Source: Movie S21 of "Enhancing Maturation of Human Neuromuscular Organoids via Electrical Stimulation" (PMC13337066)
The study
The authors grow organoids containing spinal cord neurons and skeletal muscle from human induced pluripotent stem cells, give some of them electrical pulses, and compare them with unpaced controls.

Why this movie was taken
It is one of three calcium recordings (control, stable pulses, increasing pulses). This one is labelled day 60 chronic EPS, stable: 0.5 Hz, 10 V, 10 ms pulses for 30 min every other day from day 30 to 60. The intact organoid was then attached to a Matrigel-coated plate for four days and loaded with Fluo-8 AM (grey, brighter when calcium rises). The line is probably WTC-11 with GFP-tagged titin; the movie does not say. Spinning disc confocal, aimed at neurons in the outer region; muscle cells may also be present. Single panel, labelled "Baseline" and "Glutamate (25 uM)"; the last usable frame is black with only the glutamate label. Methods: 1 min baseline at 1 frame/s, then 1.5 min after glutamate at 10 frames/s. No clock; playback timing unknown. Scale bar 50 µm.

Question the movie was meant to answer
What does the calcium signal in these cells do before and after glutamate is added?

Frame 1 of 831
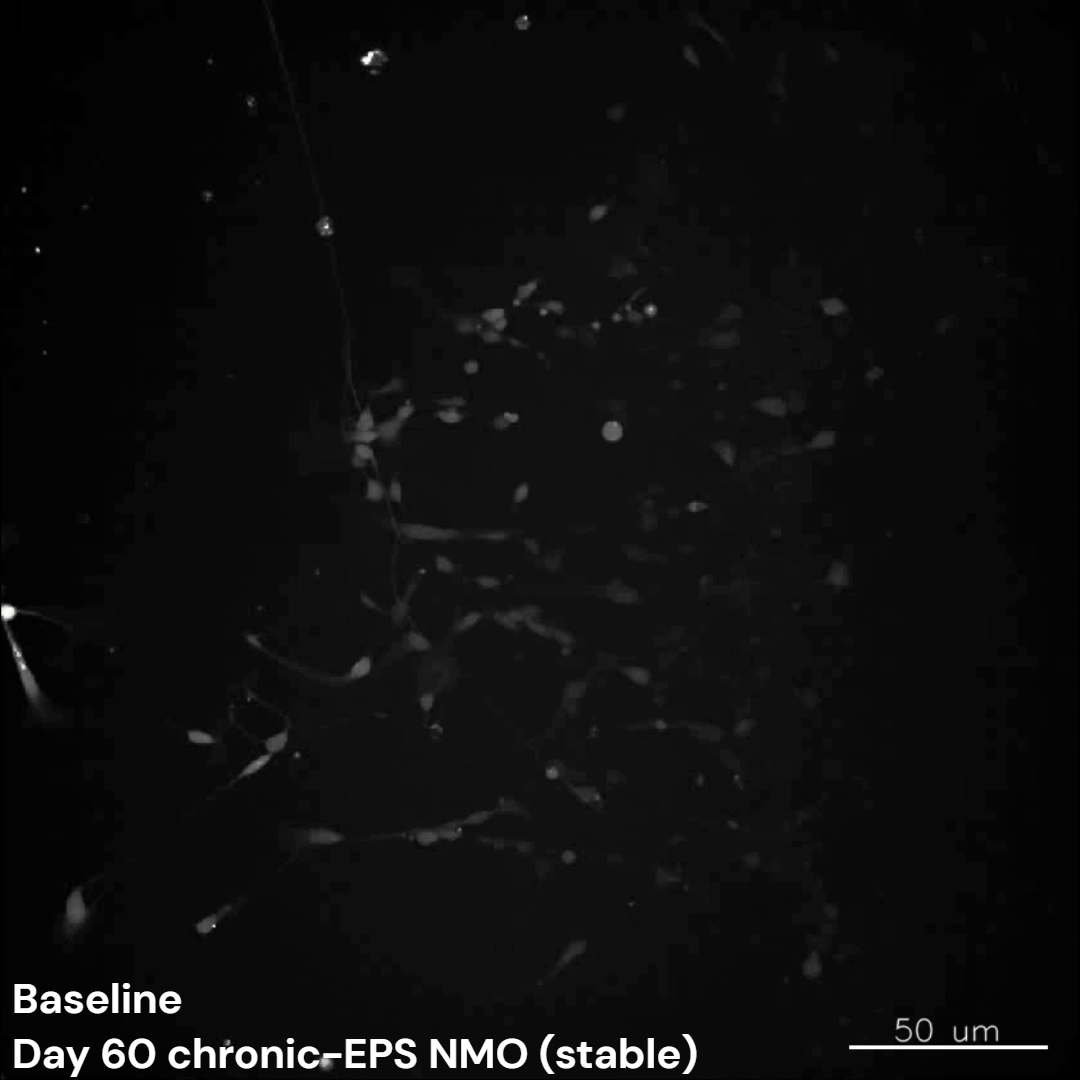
These are cells at the outer edge of a human neuromuscular organoid that have spread and extended processes after four days on Matrigel. By the scale bar many bodies are only about 5–9 µm long and 3–5 µm wide, with one or two tapering processes. A fine, axon-like fibre more than 100 µm long runs into one cell cluster, and other cells line up along shared processes. These shapes suit small, young spinal neurons, but Fluo-8 does not identify cell type, so glia, progenitors or muscle cells could be among them.

Resting neurons pump cytosolic calcium down to around 100 nM. When they fire, voltage-gated channels let calcium in, and Fluo-8 brightens. Glutamate should open AMPA/kainate and NMDA receptors, depolarising any neuron that carries them. Vertebrate muscle is driven by acetylcholine, so it would probably respond only through motor neurons. Adding glutamate therefore tests whether these chronically paced cells have working receptors and excitability.

At baseline most cells are dim and fairly even, consistent with low resting calcium. One cell at the edge of the field is far brighter, along with its process; it may be active, calcium-overloaded or simply heavily loaded with dye, and titin-GFP could add a constant signal. A single frame cannot show whether any cell is firing spontaneously.

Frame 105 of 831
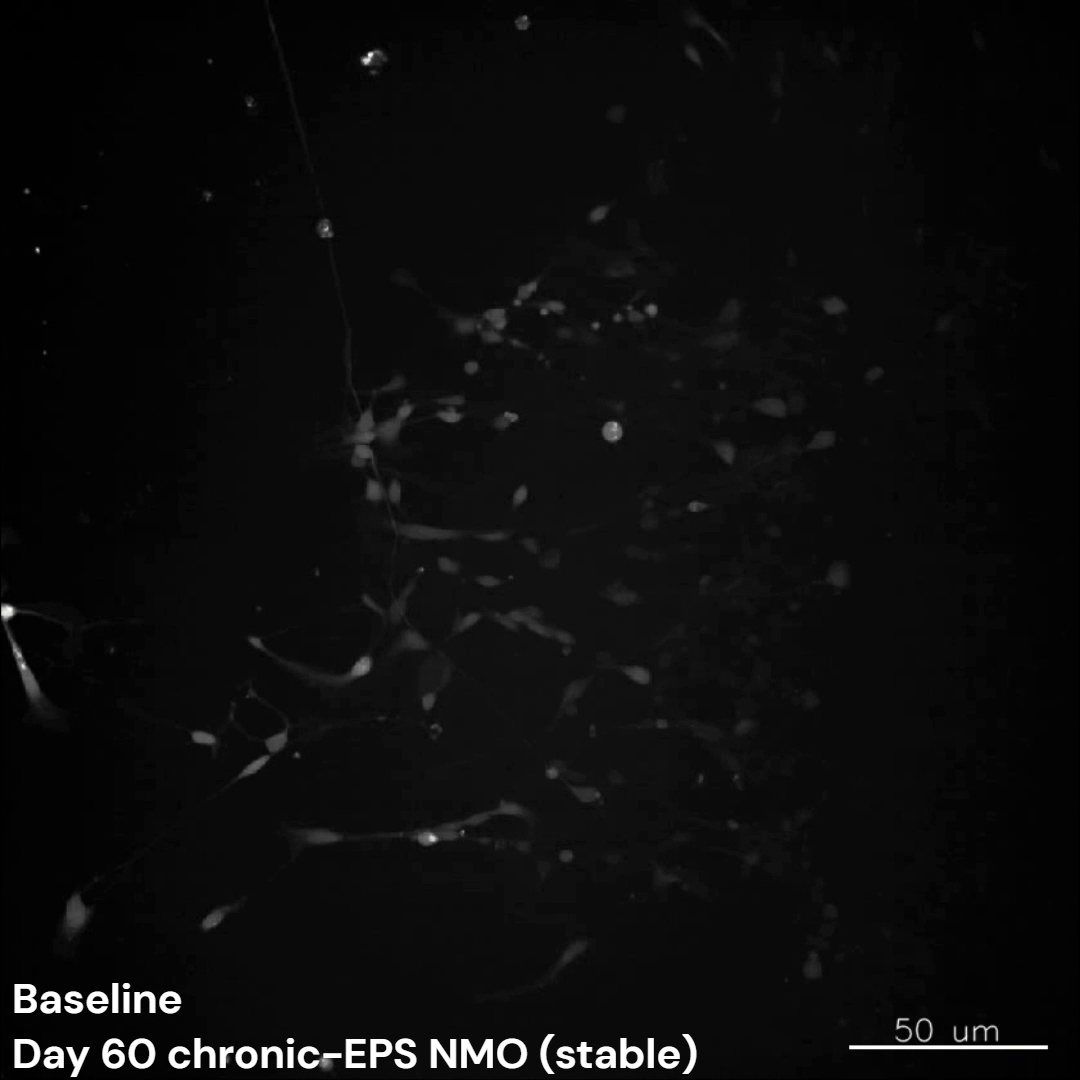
Before any glutamate arrives, several cells are already raising calcium on their own. The body on the lower shared process is the most active: it flashes repeatedly, up to two- or threefold, for only a few frames each time, and ends the interval on another flash. One cell in the cluster at the anchored end of the long fibre also flashes at least twice. Brief, repeated rises suit bursts of spikes opening voltage-gated channels, with pumps clearing the calcium between them. The inner spindle-shaped cell brightens more than once by up to half, and the curved cell's body about doubles, then partly recovers.

The broad, dim cell beside the curved one instead makes a single, slower rise near mid-interval and returns to its starting level. Store release could do this: in human midbrain stem cells, about half the cells make spontaneous transients that need stores as well as outside calcium (PMC5671755). The round cell starts a slow climb late.

The peaks mostly do not line up, so there is no sign of a network-wide burst. The very bright edge cell sits near the recording's ceiling, so its steady look cannot show whether it is active.

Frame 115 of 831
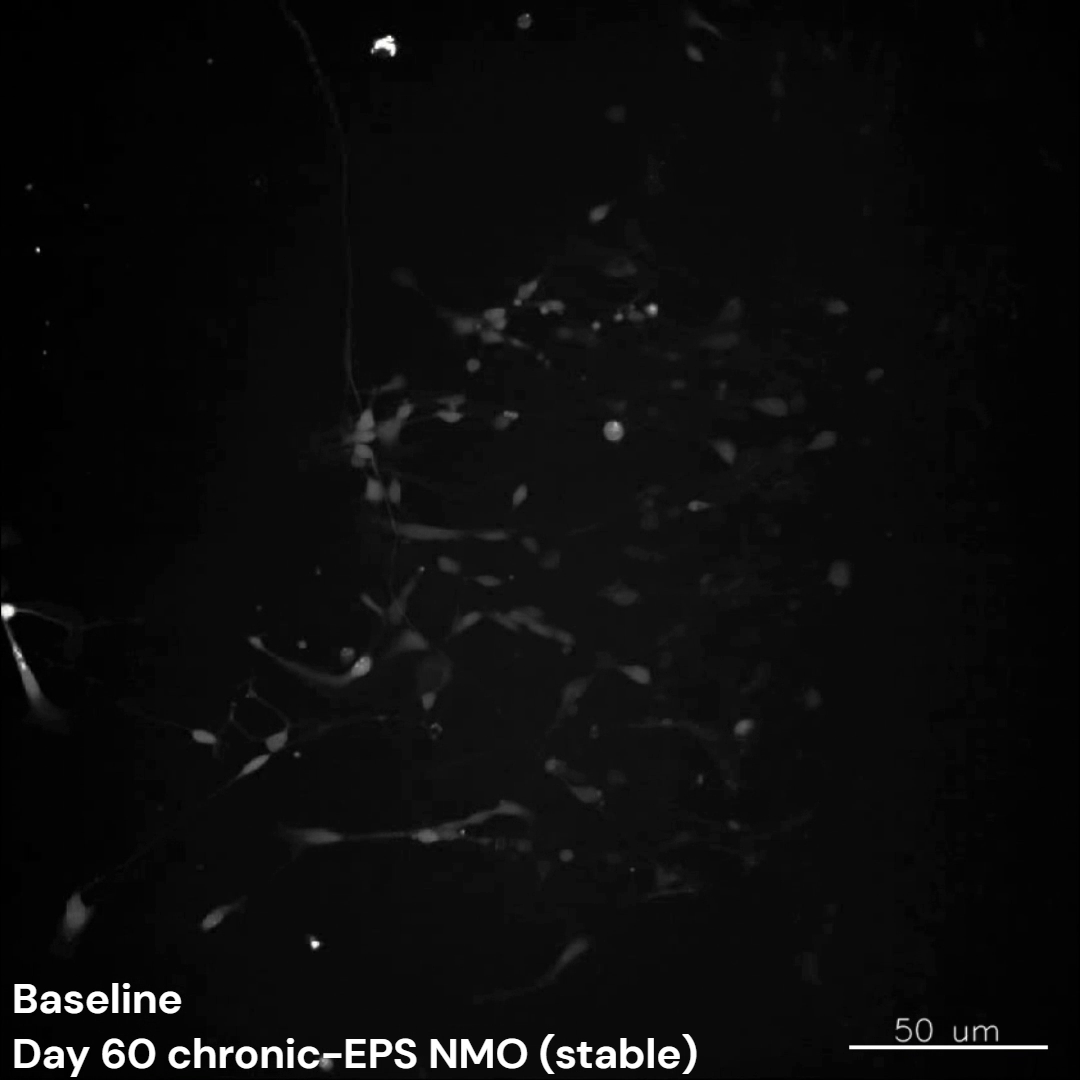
The cell body on the lower shared process finishes its calcium transient, fading to near its neighbours' level as pumps and exchangers presumably clear the calcium. Those neighbours stay steady, so this too was a local event, not a network burst.

Then the scene changes abruptly. The long axon-like fibre, straight until now, is bowed sideways, although its end stays fixed at the cell cluster. The round body on it is gone, and loose bright particles have appeared or moved, while the attached cells hold their places. A living axon would not remodel this suddenly; fluid flow probably pushed a loosely attached fibre. This may be the cut to the recording around glutamate addition, with the label lagging, but the frames cannot confirm it.

Across that break, one dim cell in the deeper, crowded region becomes clearly brighter, consistent with raised calcium. Most others, including the broad cell, barely change, so no widespread glutamate response is visible yet.

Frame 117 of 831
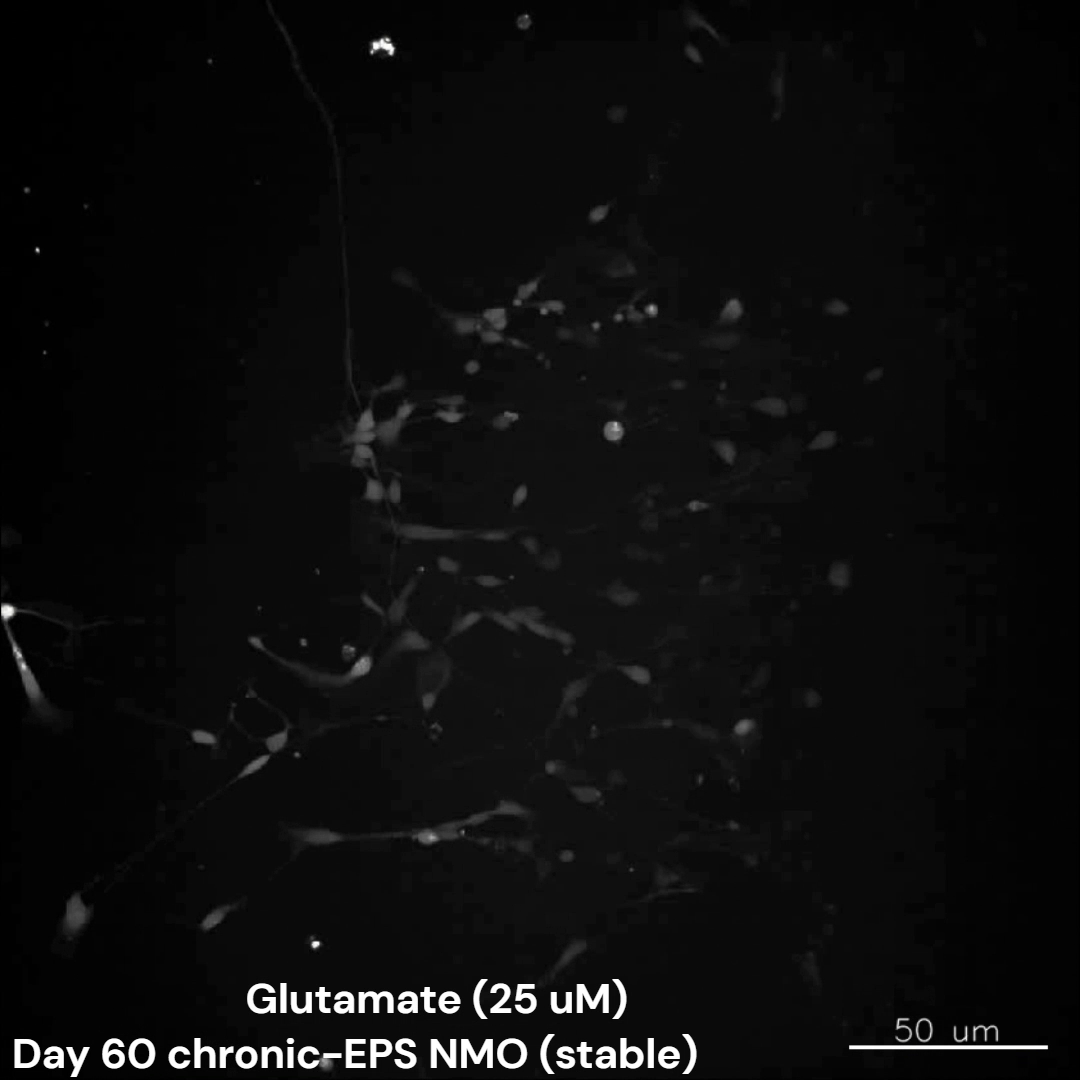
The glutamate label now appears, and the first clear calcium rises are in the deeper, crowded region. The cell that brightened across the break climbs further, and a second deep cell jumps about fourfold at this point. The body on the lower shared process also starts to rise, but it was flashing already. The curved cell, the paired spindle-shaped cells and the broad cell show little or no rise in their bodies, so there is no shared calcium surge yet. The two deep cells had been quiet through baseline, so they are probably the earliest responders, although spontaneous activity is not excluded.

Fine processes, including the one linking the spindle pair to the cell farther out, look crisper all at once. Without brighter cell bodies, this is better explained by a refreshed video image than by calcium entering neurites.

The loose fibre is already springing back toward its earlier line from its anchored end, and the label follows soon after the jump, supporting a switch to the post-addition recording. Glutamate may still be diffusing in, or many cells may carry few functional receptors; two frames cannot distinguish these.

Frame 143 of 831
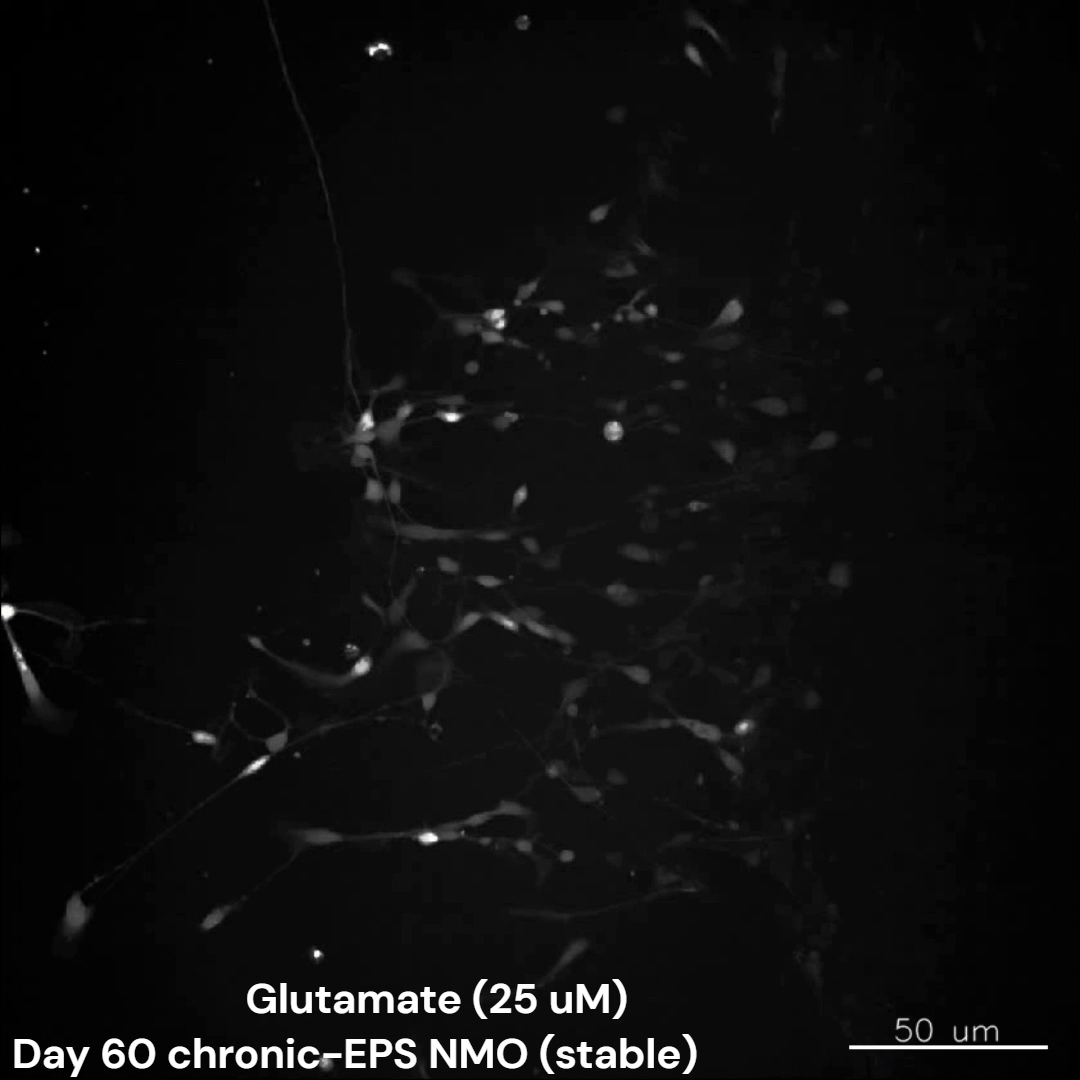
Many cells are now raising calcium within the same period, a reaction that spreads from the few deep cells that began first. About 40 of 97 measured bodies and process segments end at least 30% above their pre-glutamate level. Among the outer cells the body on the lower shared process leads. A cell in the cluster where the long fibre ends and the bright cell beside it follow, then the spindle-shaped cells, a chain of central cells and more cells in the deeper region. Most keep climbing or stay high, unlike the brief baseline flashes.

This staggered, sustained rise fits bath glutamate reaching the cells and holding AMPA/kainate receptors active, with depolarisation then opening NMDA receptors and voltage-gated calcium channels. Store release through metabotropic receptors could contribute. Several neurites also brighten, including the one running from the spindle pair toward the broad cell, so calcium probably rises in processes too.

The round cell continues the climb it began before glutamate and gains about a quarter, so only part of that may be a response. The broad cell and several deeper bodies barely change, arguing against a general brightness or focus shift and suggesting uneven receptor expression or excitability. Without a vehicle control, a mechanical effect of the addition remains possible.

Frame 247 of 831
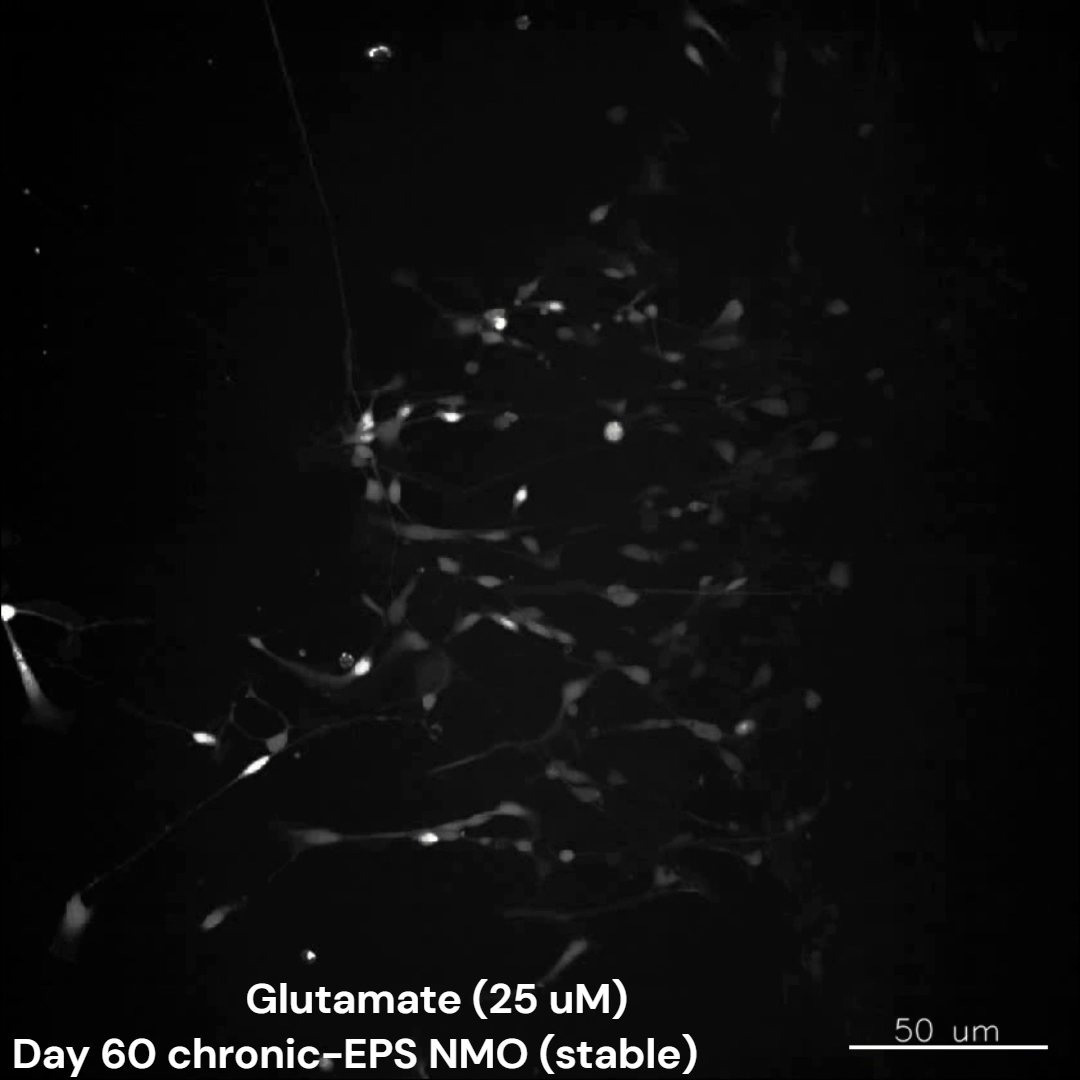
The responding cells now hold their calcium high instead of clearing it, and more cells join before the plateau is complete. The small tapered cell above the long horizontal cell and the brightest cell of the upper group climb early and stay bright. The spindle-shaped pair and the curved cell's body also brighten further, and the body on the lower shared process remains high. The round cell gains a little more and then holds. The deep cells that responded first are already falling by about a fifth to a quarter, so they probably recover or desensitise while later responders do not.

With glutamate still in the bath, a plateau would be expected where NMDA receptors, which desensitise less than AMPA receptors, and voltage-gated channels keep calcium entry matched to pumping. Pluripotent-cell-derived human neurons do take in glutamate-evoked calcium largely through NMDA receptors (PMC3725411). No synchronous rises and falls appear, so receptor drive on individual cells explains this better than rhythmic network firing.

In the deeper region, a long straight process and a curved one become visible, and a small body on the straight one lights up within a few frames. Unresponsive cells nearby keep their place and brightness, so late calcium entry is at least as likely as a focus shift, although a small local change in depth remains possible.

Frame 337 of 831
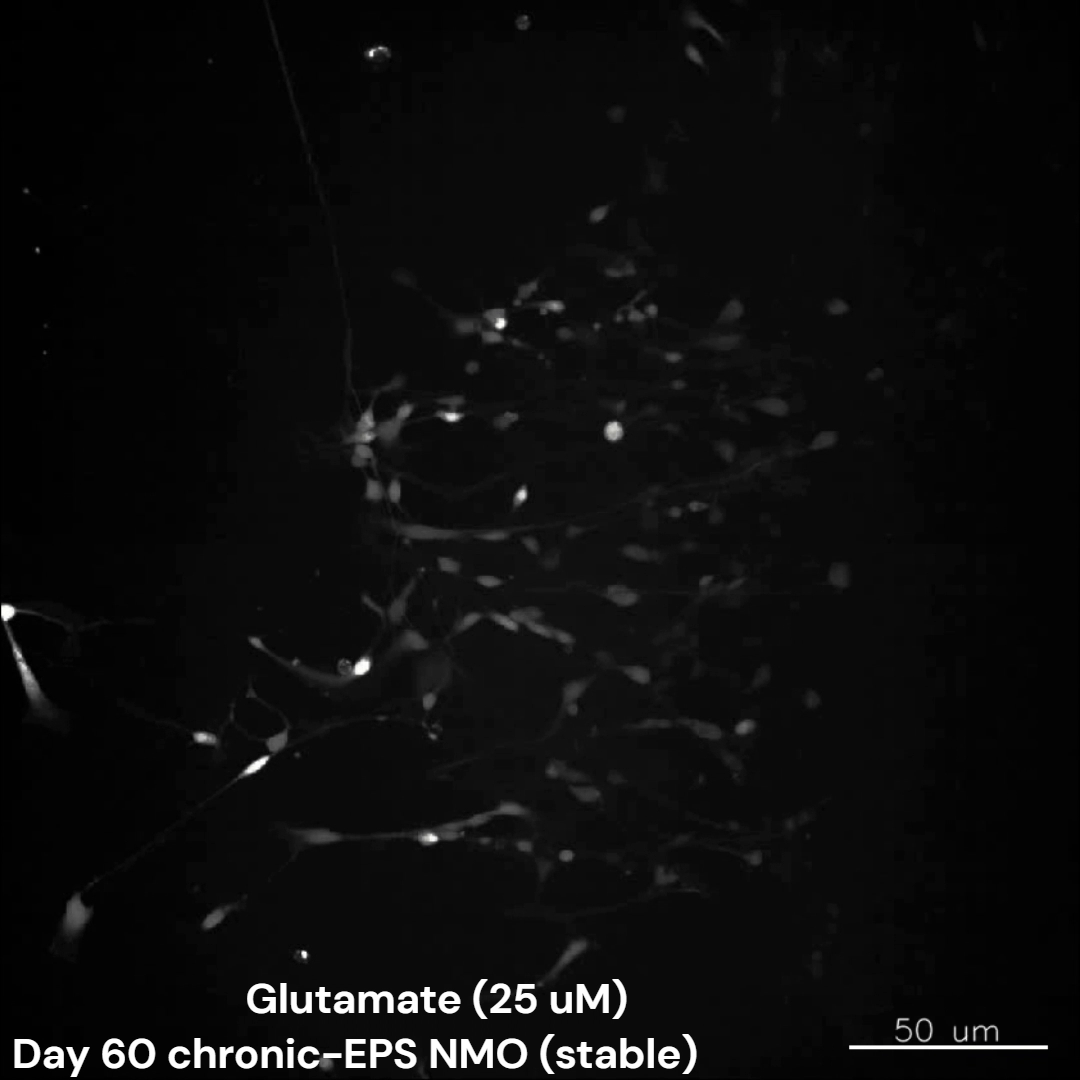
The glutamate response is easing from its plateau in many cells, with no second wave of recruitment across the field. The outer spindle-shaped cell, the brightest cell in the central chain and a cell in the cluster at the end of the long fibre all dim gradually, while the body on the lower shared process, the small tapered cell and the round cell stay bright. The curved cell's body even brightens slightly. Partial AMPA-receptor desensitisation, calcium-dependent inactivation of NMDA receptors and voltage-gated channels, and calcium extrusion could all produce such a slow, uneven decline. Unresponsive cells lose much less over the same interval, so bleaching accounts for only a small part.

The long horizontal cell now appears joined to a process running roughly 80 µm into the deeper region. Axons extend micrometres per minute at most, so it cannot have grown within this short recording; an existing process has become visible. Deeper unresponsive cells, including the one at its far end, keep their position and brightness, so the whole field has not changed focus. Calcium or dye signal rising within the process, or a slight change in its own depth, could explain it. The straight process and the small body on it fade meanwhile, consistent with calcium clearing there.

